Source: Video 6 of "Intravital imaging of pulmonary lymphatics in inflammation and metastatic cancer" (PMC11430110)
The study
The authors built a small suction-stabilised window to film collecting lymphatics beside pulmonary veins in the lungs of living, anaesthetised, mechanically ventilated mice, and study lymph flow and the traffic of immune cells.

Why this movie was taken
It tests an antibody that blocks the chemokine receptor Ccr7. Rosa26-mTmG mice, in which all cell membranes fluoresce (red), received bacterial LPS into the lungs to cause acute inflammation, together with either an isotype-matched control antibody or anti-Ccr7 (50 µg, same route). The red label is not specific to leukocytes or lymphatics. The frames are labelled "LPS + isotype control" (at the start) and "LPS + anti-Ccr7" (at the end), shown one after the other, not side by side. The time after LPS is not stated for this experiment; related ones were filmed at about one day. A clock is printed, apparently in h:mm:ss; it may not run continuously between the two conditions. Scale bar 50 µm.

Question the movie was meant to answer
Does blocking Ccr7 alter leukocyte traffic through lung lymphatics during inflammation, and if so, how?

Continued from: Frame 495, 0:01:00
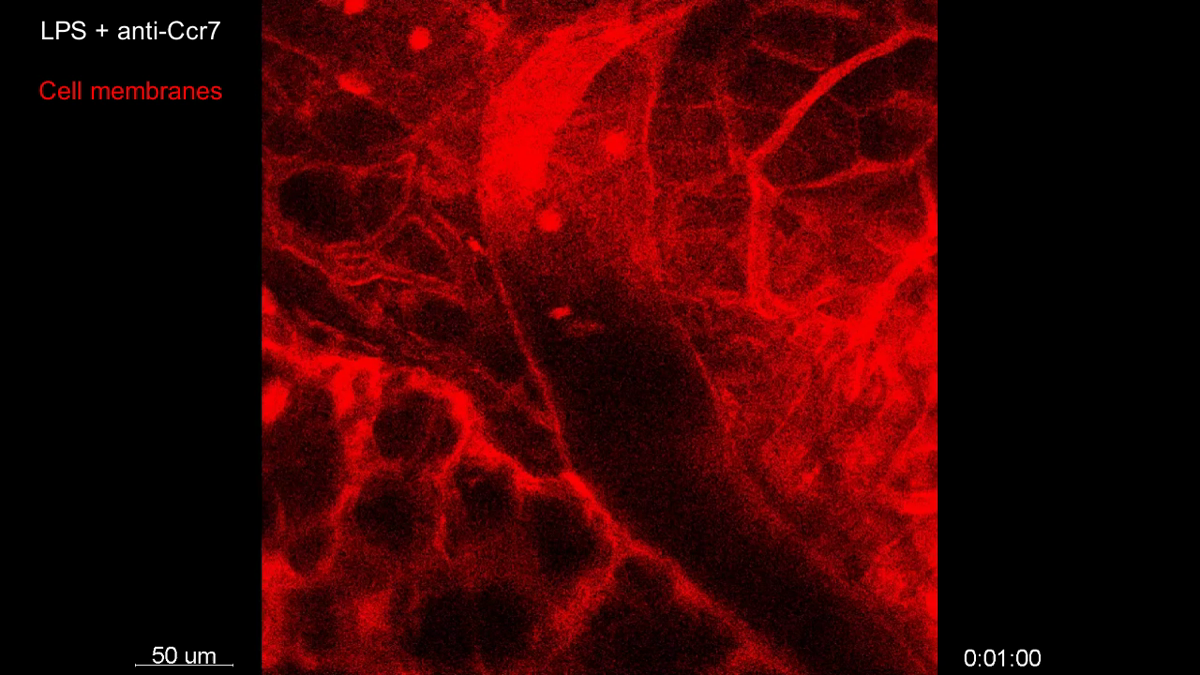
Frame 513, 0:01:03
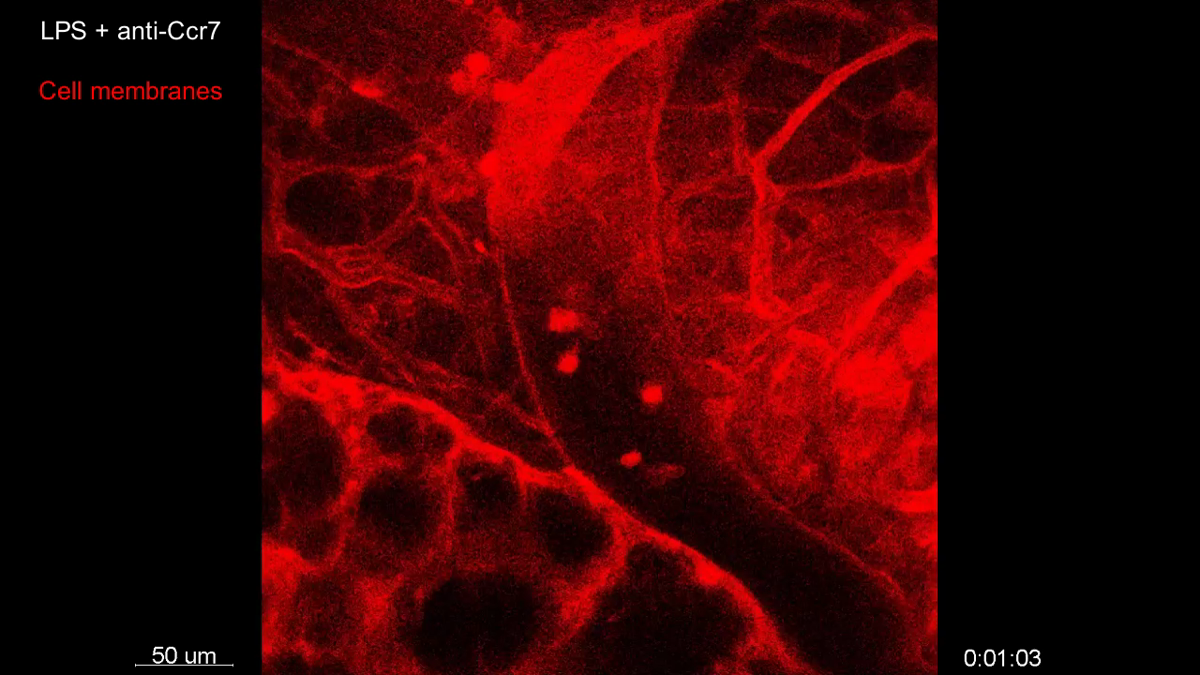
Lymph is carrying leukocytes along this anti-Ccr7 channel, so its direction is now clear: away from the bright mass. In about 3 seconds the cells inside advance roughly 70 to 130 µm, while the adjacent alveolar wall shifts only a few micrometres. That is about 25 to 40 µm per second. Dendritic cells crawling in skin lymphatic capillaries make net progress of about 1 µm per minute (PMC8161367), so fluid must be carrying these cells. The leading small cell moves in alternating large and small steps, about 20 and 2 to 4 µm, from one image to the next, which fits a rhythm faster than the images, spaced about half a second apart. Ventilation is a likely source, and a reversal between images could be missed; none is seen here.

The mass stays in place, so it is more likely wall or muscle than a drifting aggregate. I probably also erred in placing the outside round bodies in tissue: a loose group of four or so now moves together to the mass's edge, perhaps through a tributary feeding this channel.

Ccr7 blockade therefore has not abolished traffic. These cells may have entered before blockade or by other receptors, and one vessel cannot show whether numbers changed.

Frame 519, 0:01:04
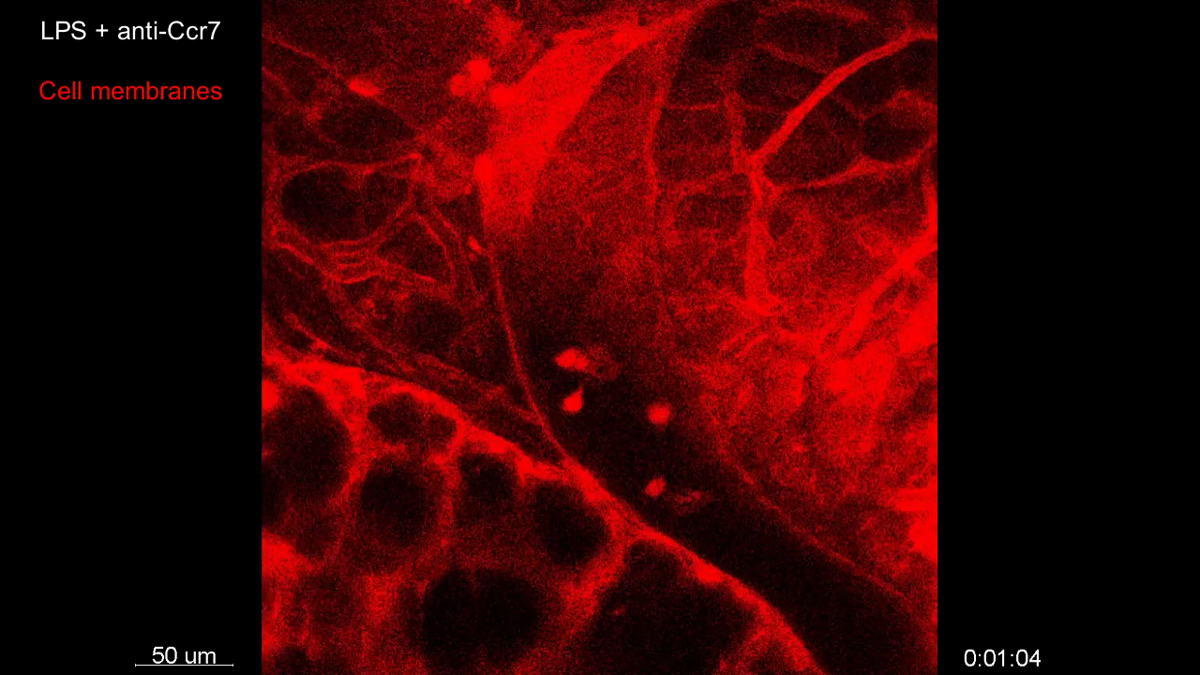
Lymph pushes the leukocytes in this anti-Ccr7 vessel another step downstream, more weakly than in the surges seen before. Four bright round cells move together, then slow. Three gain about 20 µm and the fourth about 10 µm, while neighbouring alveoli shift only a few micrometres, mostly the opposite way, so tissue motion cannot be carrying them. The slower cell is not obviously closer to a visible wall, so it may lie deeper, in slower flow near the vessel's floor or roof. Ventilation may drive the pulse; no backward swing appears, although images half a second apart cannot exclude one.

Dark lymph still separates the four, so they travel singly. Fainter bodies beside two of them move along too and are probably leukocytes partly out of focus.

The round cells at the mass's edge hardly move, so they may be stalled there or outside the channel; whether a tributary is feeding them in remains open.

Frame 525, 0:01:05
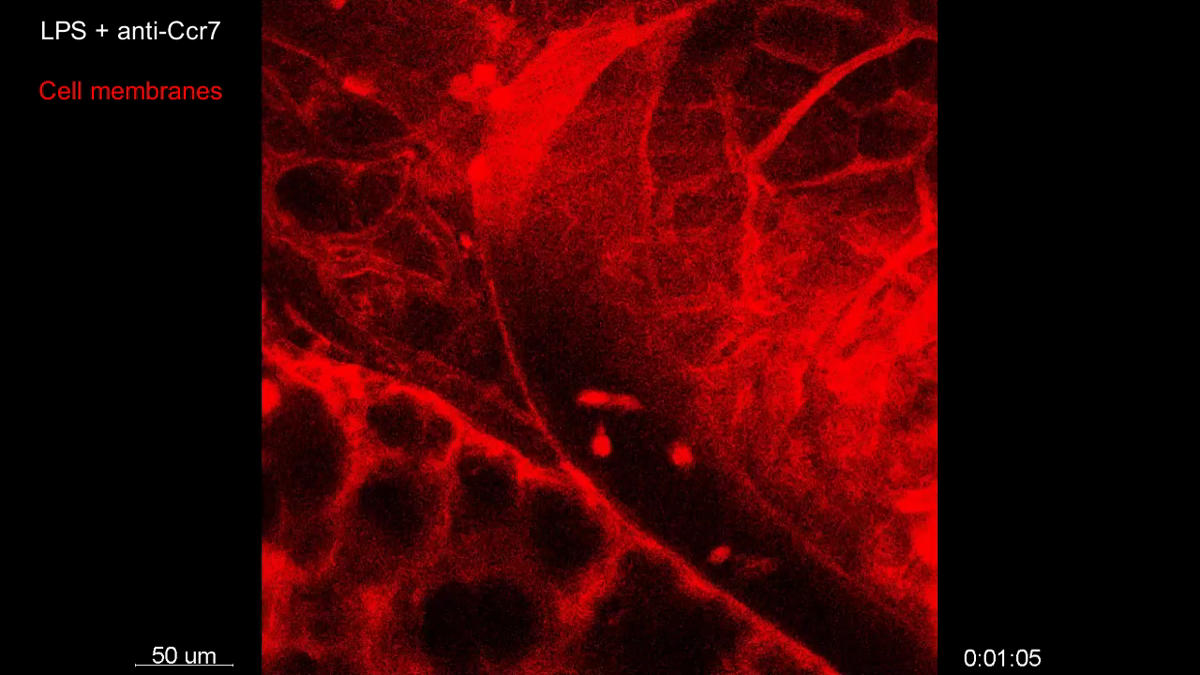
Lymph accelerates the leukocytes downstream in this anti-Ccr7 vessel, in another forward pulse with no backward swing. The three trailing bright cells first gain only about 6 µm each, then nearly 20 µm more, while the alveoli and vessel wall shift by only a few micrometres. The leading cell travels almost twice as far, about 45 µm, and its gap to the nearest follower widens from about 37 to 54 µm. A faint neighbour keeps pace with the leader, so faster local flow is likelier than independent crawling. The channel seems to narrow there, which should speed lymph, although a more central depth in the stream could do the same.

One trailing cell keeps a short tail pointing upstream, possibly a uropod or another protrusion. Another now abuts its formerly faint companion, so I was too firm in saying all the leukocytes travel singly: this may be a doublet, or two cells overlapping in depth. Neither feature can yet be attributed to Ccr7 blockade.

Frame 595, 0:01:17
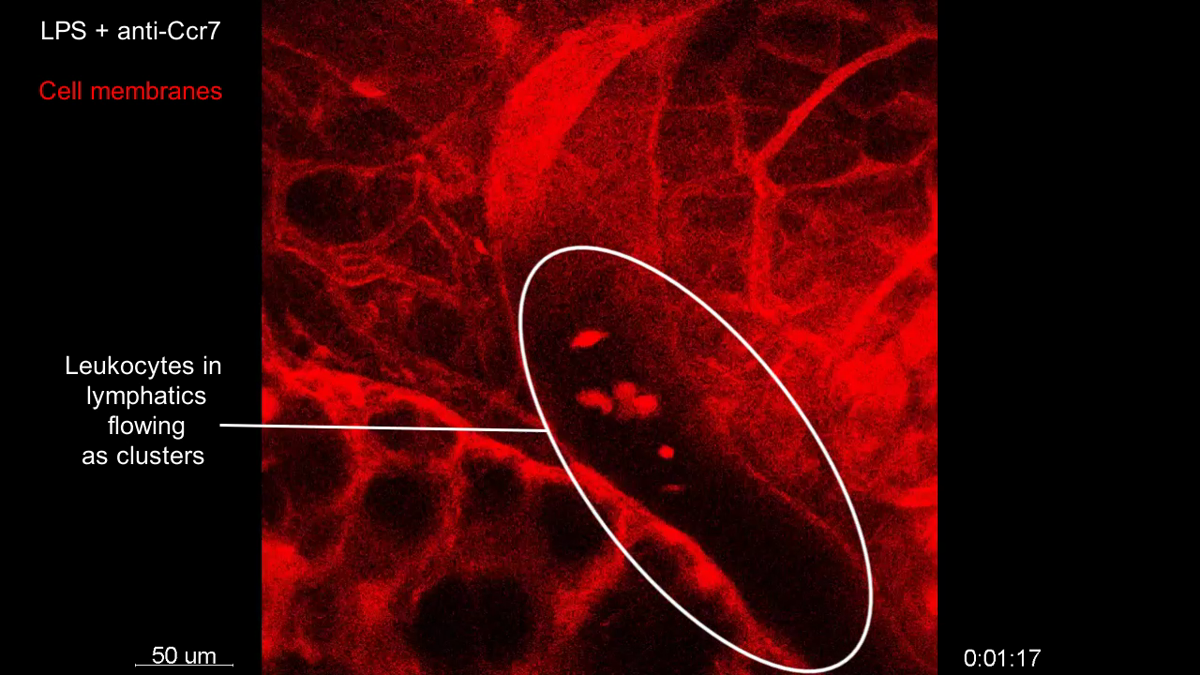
Lymph is now carrying a true cluster of leukocytes through this anti-Ccr7 vessel. The cells seen 12 seconds ago have been replaced by four or five touching or nearly touching cells, spanning about 40 µm, with single cells ahead and behind. The group advances roughly 60 µm in about 1.6 seconds, slowing as it goes, and shifts its outline without dispersing, so adhesion between cells is likelier than chance overlap. It also gains on the single cell ahead, probably by riding faster lymph. The foremost faint body swings back and forth by about 20 to 40 µm from one image to the next, while the tissue shifts only a few micrometres. If it is one cell, lymph near it reverses at times even in this vessel.

This matches the authors' label of clustered flow, against mostly single cells in the control. The round cells parked beside the bright mass for about 10 seconds vanish at about 0:01:14, and a cluster of similar size emerges on the channel side of the mass within two seconds. The cells were therefore probably already gathered at this junction, then released together. Perhaps, without Ccr7 guidance, cells pile up in upstream lymphatics and leave in batches, or adhere more to each other; the movie tests neither, and one vessel per condition cannot prove the effect.

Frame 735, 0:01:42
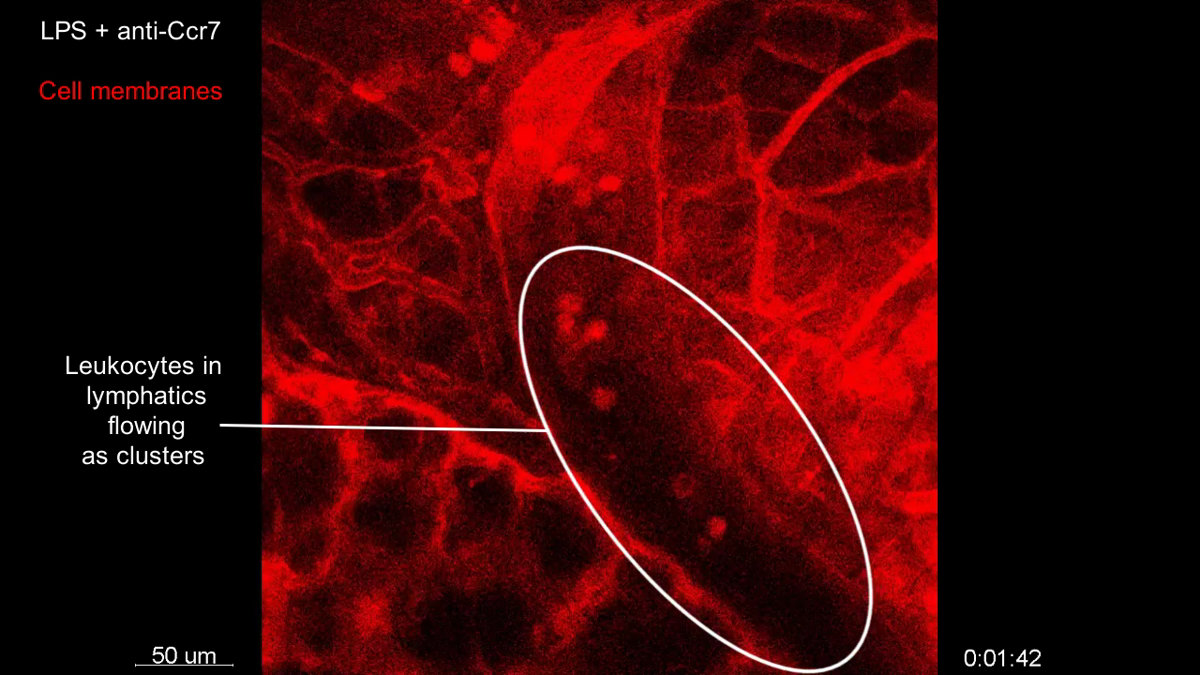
Lymph brings another group of leukocytes through this anti-Ccr7 vessel, so the earlier cluster was not a one-off. That cluster stayed together to the downstream end of the channel, which it reached at about 0:01:23, so it held for roughly 8 seconds of flow. The channel then stayed almost empty for about 10 seconds before the next cells came. Now three nearly touching cells span about 20 µm, a single cell leads them, and a looser pair lies farther ahead. The pair has advanced about 130 µm in the last 3 seconds, in fairly even steps of 16 to 28 µm per half second and with no reversal. That is about 40 µm per second, so ventilation is not visibly pulsing this stretch of flow, although breaths may fall between images.

More leukocytes stream from outside the main channel to the bright mass and apparently across it, reappearing on its channel side. A tributary therefore probably joins here, and the mass, still fixed, is probably junctional wall or muscle. Converging streams could themselves gather cells, so Ccr7 blockade is not the only explanation. Traffic clearly persists and is more grouped than in the control, but separate vessels with different geometry cannot establish cause.

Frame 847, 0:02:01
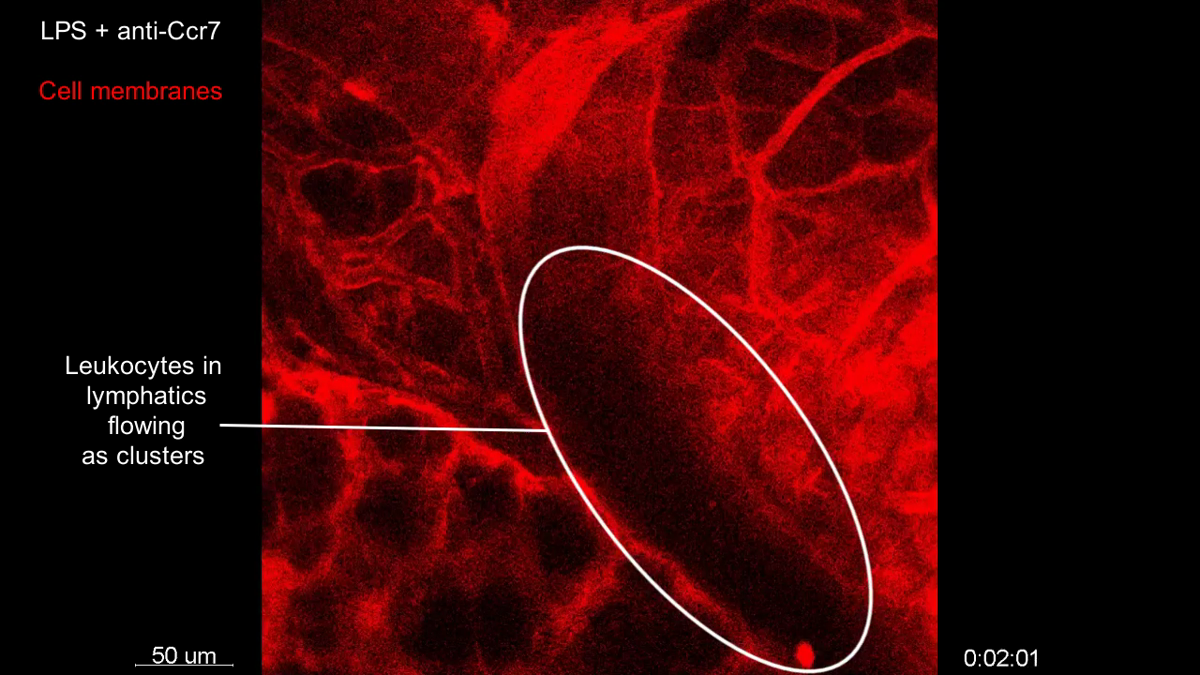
Lymph delivers the densest batch of leukocytes in this anti-Ccr7 vessel, then clears it. From about 0:01:43 to 0:01:49 cells pour past the bright mass until roughly fourteen share the channel, some touching and others spread across its width, and the crowd moves downstream together. In alternate images the cells appear as long streaks and flattened bars, then as round cells again about half a second later, so the streaks are probably fast movement during scanning rather than strands or changed cell shape.

A loose group of about four cells follows and leaves by about 0:01:53, then a spaced pair moves downstream at roughly 20 to 35 µm per second. By 0:02:01 one bright cell remains, at the downstream end, and none waits beside the mass. Flow has not stopped and the walls are still in view, so the emptiness more likely reflects a gap in supply than blocked drainage, although cells could lie at other depths.

Leukocytes thus come in batches with lulls, and not always tightly clustered. Batchy release fits altered entry or adhesion under Ccr7 blockade, but also intermittent tributary emptying. In the authors' companion recordings, an LPS-inflamed lung without this antibody also passes a dense batch through a valve, so a crowd alone is not a signature of the blockade.

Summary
Collecting lymphatics drain lymph and leukocytes from these LPS-inflamed lungs. In the control (clock 0:00:34–0:01:06), lymph sloshes beside narrowly parted valve leaflets, about 40 µm per swing, in step with tissue motion at about 1.7 cycles per second that is probably ventilation. Beneath this, separate leukocytes gain ground and pass the valve one at a time: a faint cell lies beyond it at about 0:00:46, the bright cell passes at about 0:00:49 after swinging at the gap, and others follow near 0:00:57 and 0:01:04.

The anti-Ccr7 part (0:01:00–0:02:01) shows a separate recording, in a vessel without a visible valve. Its leukocytes move at about 25 to 45 µm per second, far faster than crawling. They are mainly loose singles by 0:01:04, a possible doublet at 0:01:05, and a cluster of four or five that stays together from about 0:01:15 to 0:01:23. After a lull of about 10 seconds, further groups arrive from about 0:01:38, ending in a dense batch with roughly fourteen cells in the channel at 0:01:43–0:01:49. The channel is nearly empty by 0:02:01. The large bright mass never drifts, so it is probably wall or muscle.

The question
Partly. Blocking Ccr7 does not abolish leukocyte traffic in this vessel, and the cells more often travel in groups. Control cells are mostly separated by lymph (best at 0:00:54, with brief contacts near 0:00:50), whereas treated cells form touching groups at 0:01:17 and 0:01:42 and a crowd at 0:01:44, agreeing with the authors' labels. Clustering is intermittent, with long lulls. Grouping alone is not proof of blockade: in the authors' companion recordings, LPS-inflamed lungs without this antibody also carry dense batches or crowds of leukocytes. Their Ccr7-knockout recording is labelled as having no visible leukocytes in the lymphatic, unlike this antibody-treated vessel, so incomplete blockade or cells already inside are possible. The movie shows one vessel per condition, with different geometry and no pre-treatment view. It therefore cannot establish cause, reduced entry, total cell numbers or cell type. Cell-to-cell adhesion, batchy release and a converging tributary all remain possible.

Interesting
1. Control lymph clearly reverses, whereas treated lymph looks almost entirely forward, with one faint body seeming to swing back near 0:01:17. Confidence that the vessels truly differ is low: treated images are about 0.5 s apart against 0.2 s in the control, and the slow 7 s tissue rhythm is probably aliased breathing or heartbeat. Ventilation may not be the main pump either, since in a companion LPS recording cells flow with the ventilator off. Test: track beads at high speed, with airway pressure recorded and the ventilator paused, in both groups.

2. A probable tributary joins at the fixed bright mass. Cells wait beside it for about 10 seconds, vanish, and a cluster of similar size emerges within two seconds, so groups may form at this junction. Confidence is moderate for the junction and low for the cause. Test: image Prox1 reporter and smooth-muscle actin in three dimensions, and count clusters upstream and downstream of matched junctions in control and treated lungs.

3. The control leaflets stay narrowly parted through breathing swings, yet the bright cell, once past them, stays on the downstream side for as long as it is seen. The valve may limit backflow without sealing fully, perhaps because inflammation alters it. Confidence is low, since one optical plane can miss closure. Test: film labelled leaflets volumetrically, with tracer downstream, with and without LPS.

